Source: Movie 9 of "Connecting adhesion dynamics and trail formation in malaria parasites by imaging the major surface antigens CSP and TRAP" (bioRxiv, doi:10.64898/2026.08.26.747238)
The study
The authors film Plasmodium berghei sporozoites, the stage transmitted by mosquitoes, gliding on glass. They ask how two surface proteins, the adhesin TRAP and the abundant coat protein CSP, behave during movement.

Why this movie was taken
It is the slower-gliding example, paired with a faster one, used to follow TRAP along the parasite over time. The sporozoite comes from mosquito salivary glands and carries GFP-tagged TRAP at its own gene locus; no drug treatment is stated. Imaging is orbital ring TIRF, which excites GFP only close to the glass. Left: GFP-TRAP, apparently with inverted grey levels (darker = more signal). Middle: transmitted light. Right: merge, GFP-TRAP in magenta. Frames are 1 s apart; the printed clock runs from 00:00 to 02:48 (min:s). Scale bar 5 µm. The panels do not label which end of the parasite is the front.

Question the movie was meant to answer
Where is GFP-TRAP signal found near the glass while the sporozoite glides, and how does it change over time relative to the parasite and the substrate?

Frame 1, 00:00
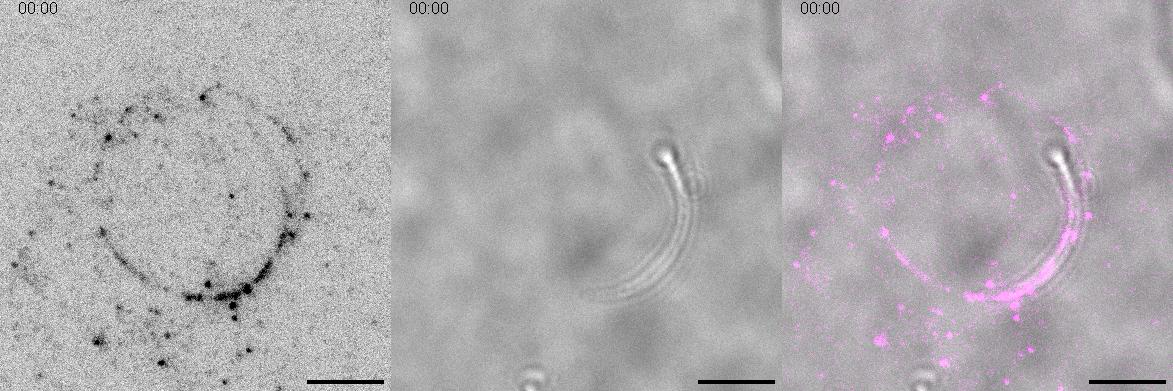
The sporozoite is a crescent-shaped cell that glides without cilia or changing shape, and on glass its curvature usually takes it in circles. From other work, micronemes secrete TRAP at the front end. TRAP's outer part grips the substrate, while its tail couples to actin filaments that myosin A, anchored beneath the plasma membrane, drives rearward. The cell advances over these adhesions, and rhomboid cleavage then helps release them. The movie asks where TRAP engages the glass in a slow glider, and whether it travels with the parasite or stays put.

Here GFP-TRAP is concentrated, in uneven patches, under the lower half of the body, probably the main contact zone. Little lies under the opposite, refractile end, which may be raised off the glass; TIRF would miss TRAP there, so this does not show that TRAP is absent. Fainter GFP-TRAP continues beyond the cell as a broken ring, roughly 13 µm across, with scattered puncta around it. The ring fits a circular trail of shed TRAP from earlier laps, implying that the GFP-bearing part was left behind, though one frame cannot prove this parasite laid it all. With trail on both sides, neither direction nor front end can be assigned yet.

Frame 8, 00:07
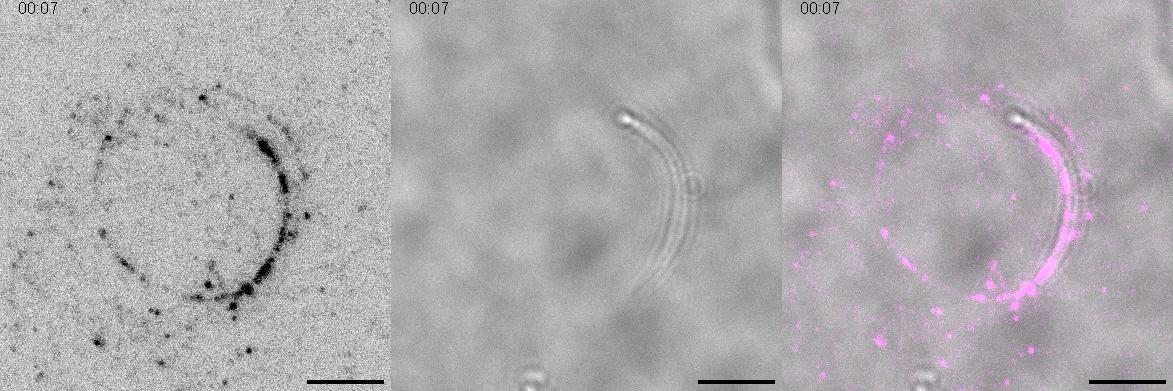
The sporozoite glides counter-clockwise with its refractile end leading, advancing about 3.5 µm in 7 s (roughly 0.5 µm/s), so that end is the front and the TRAP-rich stretch seen at first was the rear half. From about 00:02 a second GFP-TRAP zone appears a couple of micrometres behind the front tip. Its older part stays nearly fixed on the glass while its leading edge extends forward, as expected if the cell adds adhesions and then passes over them. Fresh secretion of TRAP could supply this, but so could a raised front settling into TIRF range; these frames cannot separate the two.

At the back, the densest TRAP signal now ends closer to the withdrawn rear, and only weak fragments remain where the rear had been. Some TRAP is thus probably left on the glass. The old arc and bright puncta hold still as the parasite passes just inside the arc, supporting earlier deposits on the substrate.

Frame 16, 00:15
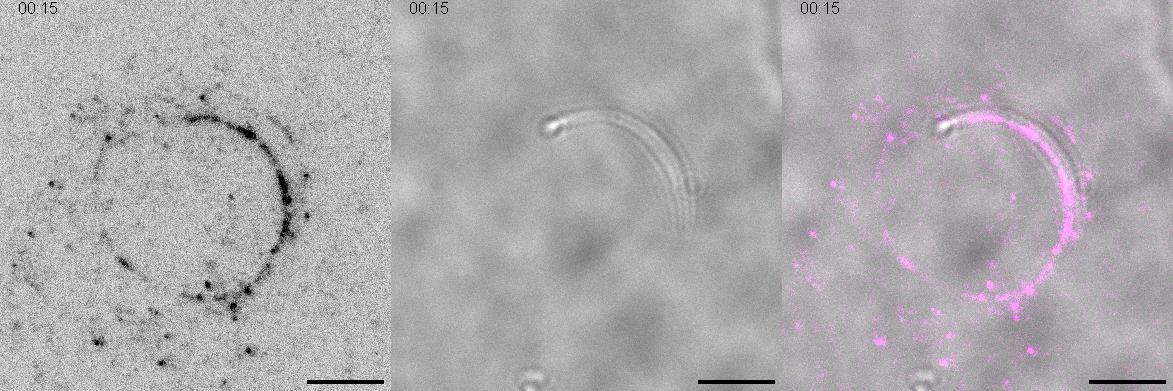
The sporozoite keeps gliding counter-clockwise, front and rear each covering about 5 µm in 8 s (roughly 0.6 µm/s), by advancing over TRAP contacts that barely move on the glass. The dense patch midway along the body at 00:07 is still at the same spot on the glass at 00:15, but now lies under the rear part. The front zone's dense patch also stays put after about 00:10, while GFP-TRAP extends forward as a thinner streak. This fits TRAP gripping the glass while the actomyosin motor pushes the cell ahead.

At the rear, the dense trailing end of the signal behaves differently: from about 00:10 it moves forward about as fast as the tail, and by 00:14 the stretch it covered has broken into fainter fragments. Either the contact is peeled from its back, or some TRAP there is carried along with the cell. The tip speeds up from roughly 0.4 to 0.7 µm/s at about 00:10, before the last strong signal breaks up, so that final loss did not start the acceleration, though earlier loosening could have eased a brake. Most of the lost signal probably left with the cell, dispersed after cleavage or lifted out of TIRF range; the remainder supports TRAP shedding into the trail.

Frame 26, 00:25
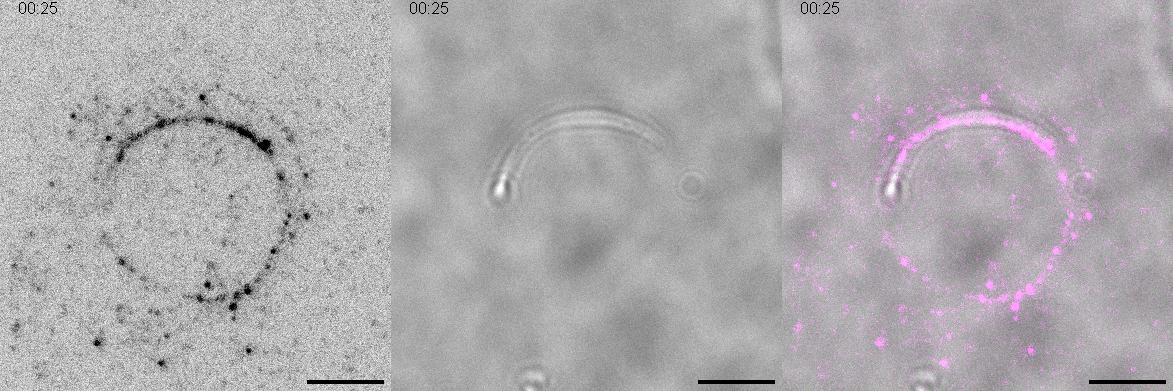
The sporozoite keeps moving over TRAP contacts that stay fixed on the glass, and one contact can now be followed almost from front to back. The dense patch in the front zone at 00:15 has held its place for 10 s while the body slid over it, and by 00:25 it lies under the rear part. New GFP-TRAP signal extends forward as a thin streak that stops about 2 µm behind the still refractile tip, so contacts keep forming just behind the front.

The front advances about 5.5 µm, but unevenly: it slows to roughly half speed around 00:20–00:23, then recovers as the rear pulls past a strong patch. That resembles the earlier release, but timing still cannot prove that rear adhesion acts as a brake. A small punctum remains where that patch was, direct evidence that this parasite deposits TRAP. By 00:25, a compact focus marks the trailing end of the contact, probably TRAP accumulating before release, although closer apposition to the glass could also brighten it.

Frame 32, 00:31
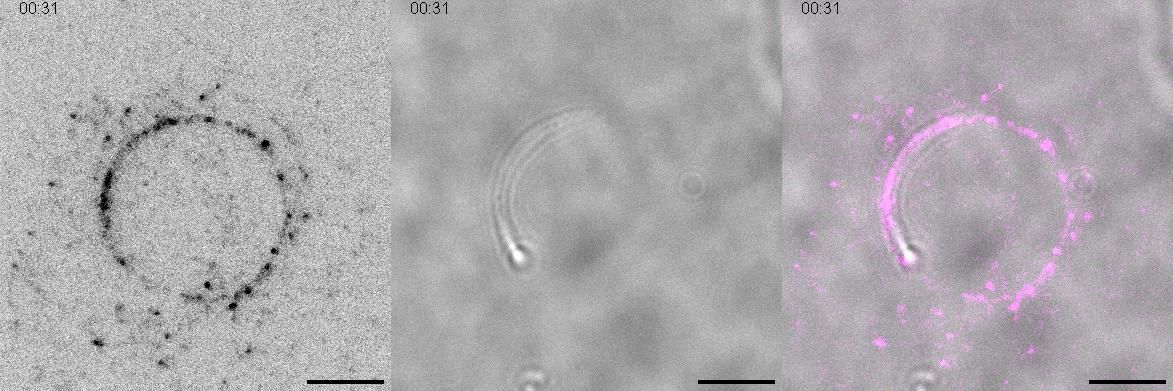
The sporozoite completes another adhesion–release cycle, this time leaving a conspicuous TRAP deposit. The compact focus at the back of the rear contact stays fixed as the tail pulls away from it after about 00:27, and it remains bright behind the cell at 00:31. At least part of the focus was therefore shed material, not just closer apposition to the glass. The dense streak just ahead of it separates from the focus and mostly fades by 00:30, so its TRAP probably left the glass with the cell or dispersed.

Meanwhile the front GFP-TRAP zone advances with the tip until about 00:27, then brightens at 00:28 into a dense patch that holds its place and lengthens forward, suggesting a newly engaged contact. The tip speeds up from roughly 0.5 to nearly 1 µm/s around 00:28–00:30, then slows. Because rear release and front engagement nearly coincide, either a lifted brake or added front traction could explain the burst. By 00:31 the tip reaches the older trail and begins retracing it.

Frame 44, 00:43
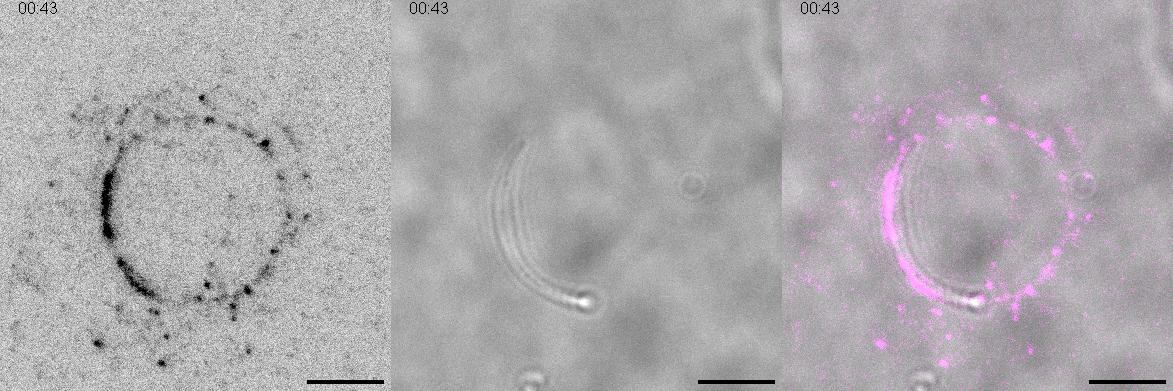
The sporozoite passes through a slow phase and then a burst, while showing that not all its GFP-TRAP is held by the glass. The tip slows to about 0.3 µm/s from roughly 00:33 to 00:39, then reaches about 0.8 µm/s by 00:41–00:43. During the slow phase a rear GFP-TRAP focus advances about 1.8 µm, as far as the tip does, so it keeps its place about 11 µm behind it. A fainter focus follows 2 µm farther back, and another rides about 2 µm behind the tip until about 00:36. These foci travel with the cell, probably as TRAP inside it or held on its surface, although a contact slipping at exactly the cell's speed would look the same.

The central contact holds its place and stays dense, consistent with sustained grip. Its forward extension splits off around 00:40–00:41 as a separate patch, dense by 00:43 and about 3 µm behind the tip, probably the next front adhesion. The tip starts to accelerate at about 00:39, while the rear foci are still present, so their fading by 00:43 did not set off the burst; a strengthening front contact could have helped. The focus shed earlier stays bright and fixed, confirming durable TRAP deposition.

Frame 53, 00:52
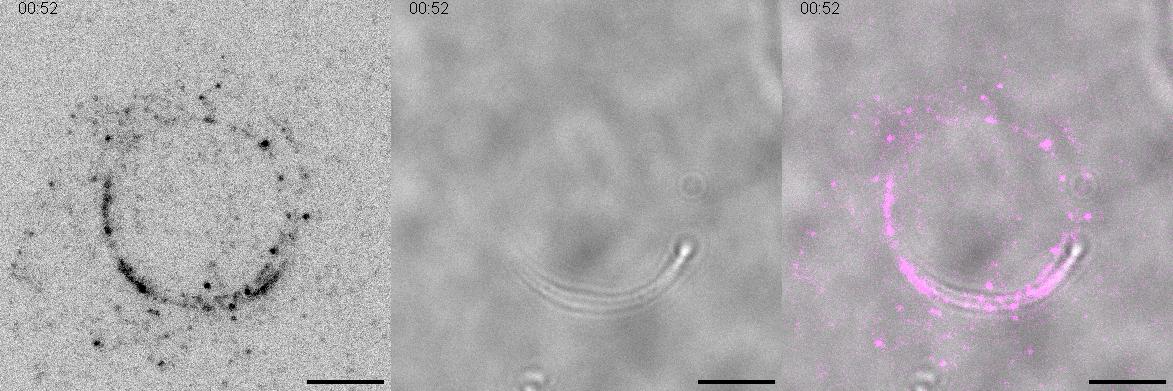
The sporozoite completes another grip-and-release cycle and gains speed. Its tip advances at about 0.5–0.7 µm/s until 00:46, then reaches roughly 1 µm/s or slightly more by 00:49–00:52. The former central TRAP contact stays fixed while the tail slides over it. It shortens from the back, is densest at its forward end around 00:48, then fades sharply over 00:49–00:51. A beaded streak remains behind the withdrawn tail, so this release leaves TRAP along several micrometres, not only in one focus.

The front patch seen at 00:43 has also held its place and now lies under the rear part, evidently the next contact to be released. Ahead of it, new signal condenses from about 00:48 but moves forward, staying roughly 3 µm behind the tip. It is probably a TRAP-rich zone not yet locked to the glass, or one continually rebuilt forward. Since it is still shifting during the burst, rear release looks somewhat likelier than firm new front grip, but timing cannot settle it.

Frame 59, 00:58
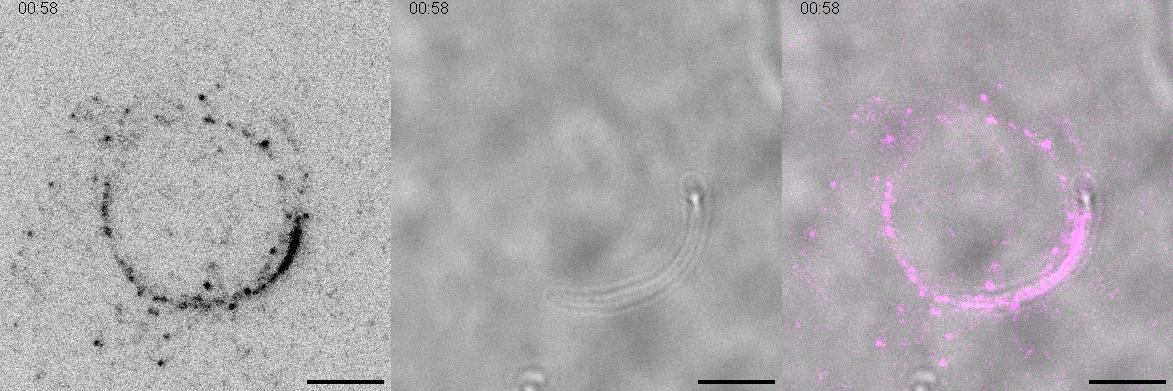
The sporozoite releases another rear TRAP contact, but without a burst: the tip slows from about 1 µm/s to a fairly steady 0.5–0.7 µm/s. The rear patch holds its place, thins from the back as the tail slides over it, and breaks up over about 00:55–00:57. By 00:58 the tail has passed, leaving faint beads on the glass, so most of the signal left with the cell, dispersed or moved out of TIRF range. The absence of acceleration weakens the idea that rear release alone sets the speed.

Meanwhile GFP-TRAP in the front zone condenses from a diffuse patch into the densest contact on the cell. Its core pauses around 00:55–00:56, but it otherwise extends and shifts forward, ending about 1 µm behind the tip instead of 2 µm. Fresh secretion, TRAP clustering or the front settling closer to the glass could explain this. Stronger front adhesion might even restrain the cell, but that is a guess.

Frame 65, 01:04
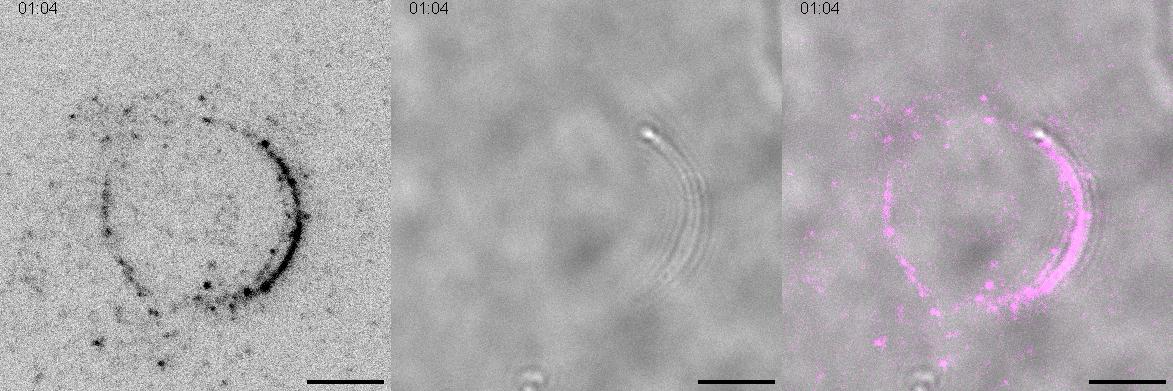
The sporozoite spreads its TRAP contact from a compact front patch into a nearly continuous band under most of the body while changing from slow to fast gliding. Its tip creeps at about 0.4–0.6 µm/s until 01:00, then holds roughly 1.1 µm/s. The dense stretch, about 3.5 µm long at 00:58, extends forward close behind the tip into a streak of about 9 µm, reaching a fixed deposit left on the previous lap. Its older end stays put on the glass and thickens just ahead of another fixed punctum. Front secretion plus rearward TRAP transport would fit, as would closer apposition of the whole body.

The previous rear contact already lies behind the tail as faint beads. Weak GFP-TRAP still under the tail, partly over older deposits, shifts forward with the cell and fades mainly over 01:02–01:04. This is probably TRAP carried along rather than an adhesion still holding, so it gives little support to a rear brake. The acceleration begins while this signal persists and while the front contact lengthens; added front traction is possible, but the timing cannot show cause.

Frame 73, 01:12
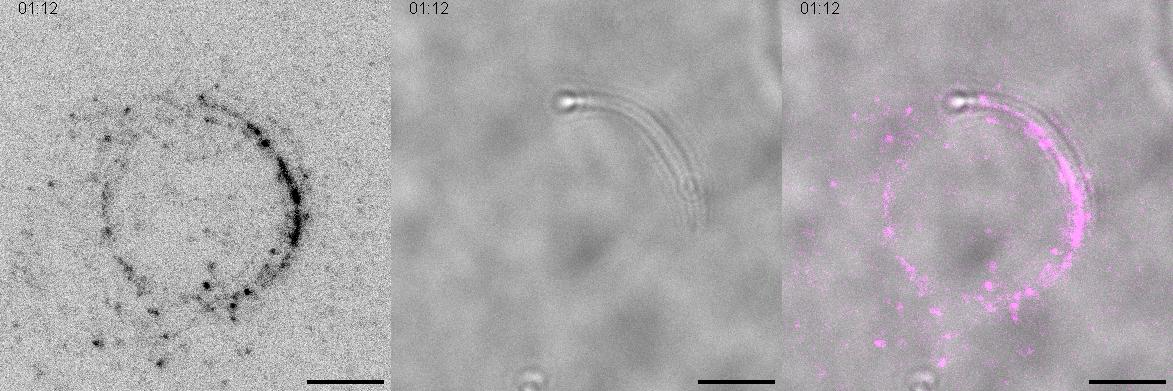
The sporozoite slows while gripping mainly at the rear, then surges as that contact lets go and a new front contact appears. Its tip advances at about 0.7 µm/s until 01:07, drops to roughly 0.4 µm/s until 01:09, then reaches about 1.3 µm/s by 01:12. During the slow phase, GFP-TRAP is densest in a thick rear patch whose back edge only creeps forward, while roughly 4 µm behind the refractile tip shows little new signal. The front may be raised, or not yet have enough TRAP engaged.

Between 01:09 and 01:11 the back edge of the rear patch retreats about 2.5 µm toward the cell, leaving weak remnants. By 01:11 a thin front streak appears just outside the older trail, and part of it condenses by 01:12. The cell therefore makes new contacts off its old track. The surge again suits a released rear brake, but the simultaneous front contact could equally add traction.

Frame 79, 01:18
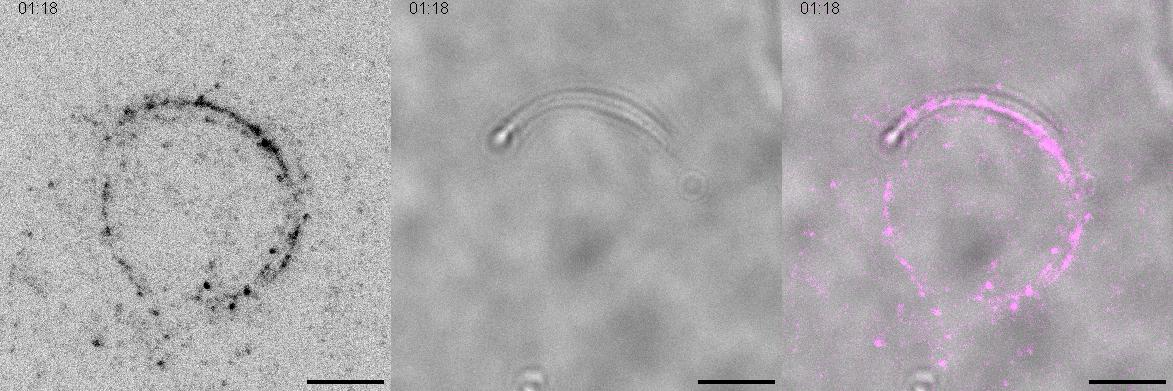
The sporozoite now exchanges a dense rear contact for a long, thin one under most of its body, and does so gradually while gliding on. The surge has ended: the tip covers about 5 µm in 6 s (roughly 0.8 µm/s), fluctuating without a sustained burst. Two kinds of GFP-TRAP signal separate at the rear. Parts of the contact hold their place on the glass and thin as the tail advances, while two foci about 11 and 12.5 µm behind the tip keep that distance as the cell moves on. The stretch just vacated is nearly bare, so at least some rear TRAP travels with the cell, on its surface or inside it; the rest may have dispersed or risen out of TIRF range. A beaded trail stays farther back. Rear release without acceleration again argues against a simple brake, though slow peeling may act differently from sudden detachment.

Ahead, the GFP-TRAP streak extends about 5 µm, staying 1–2 µm behind the tip, and by 01:17–01:18 reaches older deposits. Fixed puncta along it do not travel with the cell. Continuous secretion would fit, as would closer apposition of the front to the glass.

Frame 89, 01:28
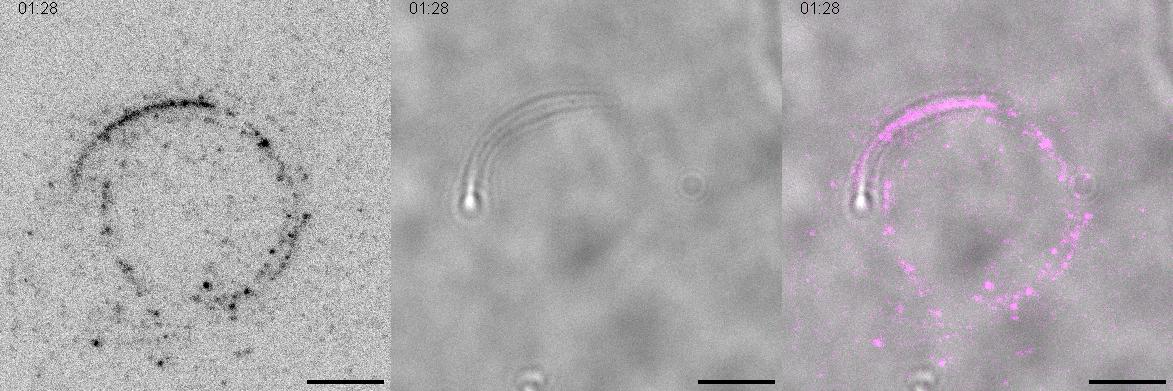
The sporozoite slows while replacing its rear TRAP contact with a band under the front and middle of its body. The tip covers about 5 µm in 10 s, at roughly 0.6 µm/s until 01:21 and then mostly 0.3–0.5 µm/s. The old rear contact thins into beads between 01:21 and 01:28 as the tail slides over it. The bright focus now behind the cell is the deposit shed on the previous lap at about 00:27–00:31. It has stayed at the same spot, and the whole parasite has passed over it without removing it. Speed does not jump during this release, again suggesting that losing rear adhesion is not enough to cause a burst.

GFP-TRAP thickens under the rear third around 01:23–01:26 beside a fixed spur on the glass, and this stretch becomes the new rear contact. A focus stays about 11 µm behind the tip throughout, so part of the thickening may be TRAP carried by the cell arriving over a fixed contact. Stronger grip there could explain the slowing, but that is a guess. Ahead, the band extends to about 1.5 µm behind the tip, up to 2 µm outside the older arc, whose puncta hold still. The cell therefore builds new contacts without following existing TRAP.

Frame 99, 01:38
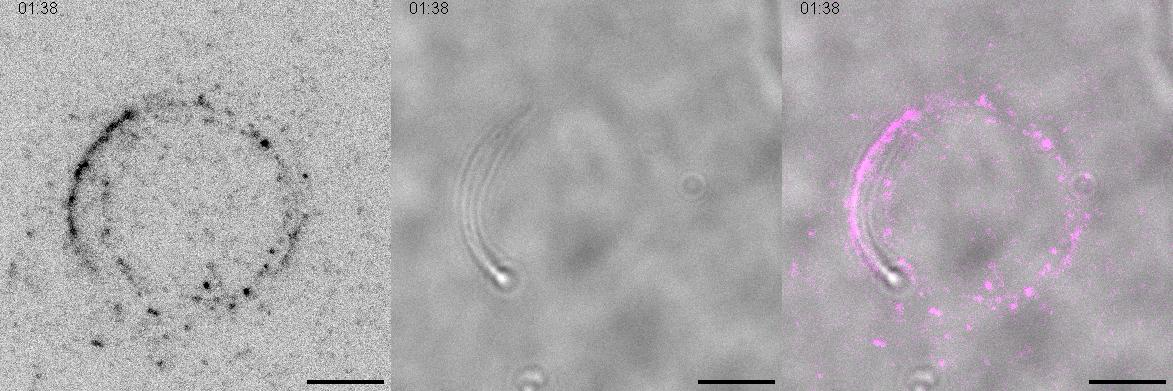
The sporozoite rolls its TRAP contact forward again: the rear is released gradually while the front extends. The tip covers about 5.5 µm in 10 s, at 0.6–0.7 µm/s until 01:33 and then about 0.4 µm/s. The back of the rear contact holds until about 01:30, then retreats nearly 5 µm by 01:36 as the tail passes, leaving faint beads beside the fixed spur. Speed does not jump, so this is another gradual release without a burst.

GFP-TRAP condenses by 01:35 at the new back edge, which then holds until 01:38 while the cell is slow. Drag from this contact could explain the slowing, but that is a guess. Another focus, which appeared about 2–3 µm behind the tip by 01:29 and kept brightening until about 01:32, stays fixed to the glass and is mid-body by 01:38. This supports anchored TRAP being overtaken by the cell.

Ahead, the streak reaches within about 1–1.5 µm of the tip, but its leading part is weak and diffuse, perhaps newly secreted TRAP not yet clustered or membrane not yet close to the glass.

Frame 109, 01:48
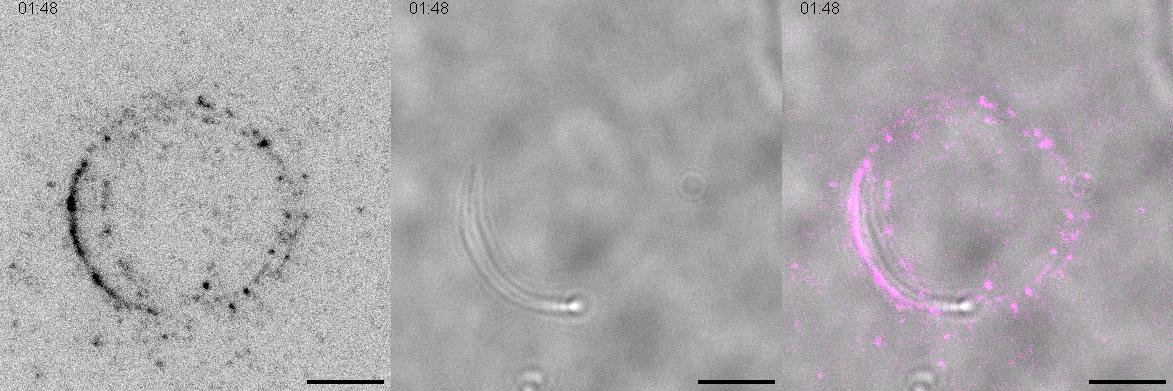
The sporozoite stalls over a gripping rear contact, then speeds up as that contact gives way. Its tip creeps at 0.2–0.4 µm/s until about 01:42, then reaches 0.6–0.9 µm/s by 01:44–01:48. The back edge of the GFP-TRAP band barely moves during the creep, is already thinning by 01:43 and then retreats over 4 µm with the tail. Thinning that begins before the fastest phase favours a rear brake here, but the earlier gradual releases without bursts show this is not a rule.

The densest TRAP seems to shift forward between spots that stay fixed on the glass. Rear foci also travel with the cell, roughly 11 and 12 µm behind the tip, and each fixed spot is brightest as these foci pass over it. The apparent jumps may therefore be carried TRAP overlapping anchored TRAP, rather than the tail compacting TRAP; closer apposition could add to it. The first spot leaves a small punctum, so most signal there moved on with the cell, dispersed or rose out of TIRF range.

Ahead, the front streak strengthens and lengthens, ending about 2 µm behind the tip among older deposits, so added front traction may also contribute.

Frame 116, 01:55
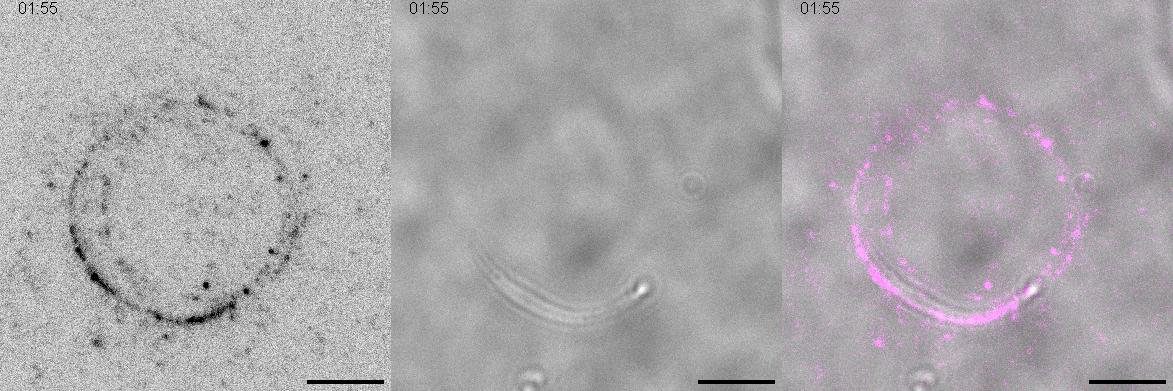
The sporozoite now divides its TRAP between two contacts, a rear one being released and a newly built front one, while gliding at a fairly even pace. The tip covers about 4.5 µm in 7 s (roughly 0.65 µm/s), with no sustained burst.

The rear signal at 01:48 breaks into weak beads by about 01:52, and its dense back edge advances in step with the tail, pausing where it crosses a fixed contact. By 01:55 the densest rear TRAP lies at a spot already fixed on the glass at 01:48. Since foci about 11–12 µm behind the tip travel with the cell, this brightening may be carried TRAP passing over anchored TRAP; compaction by the tail remains possible.

Around 01:53 GFP-TRAP condenses about 3 µm behind the tip, where the glass had shown little earlier deposit. Its dense core stays put while the contact lengthens to about 4 µm, so the cell probably supplied this TRAP, by new secretion or by membrane settling into TIRF range. As speed barely changes, a new front contact alone does not guarantee a surge.

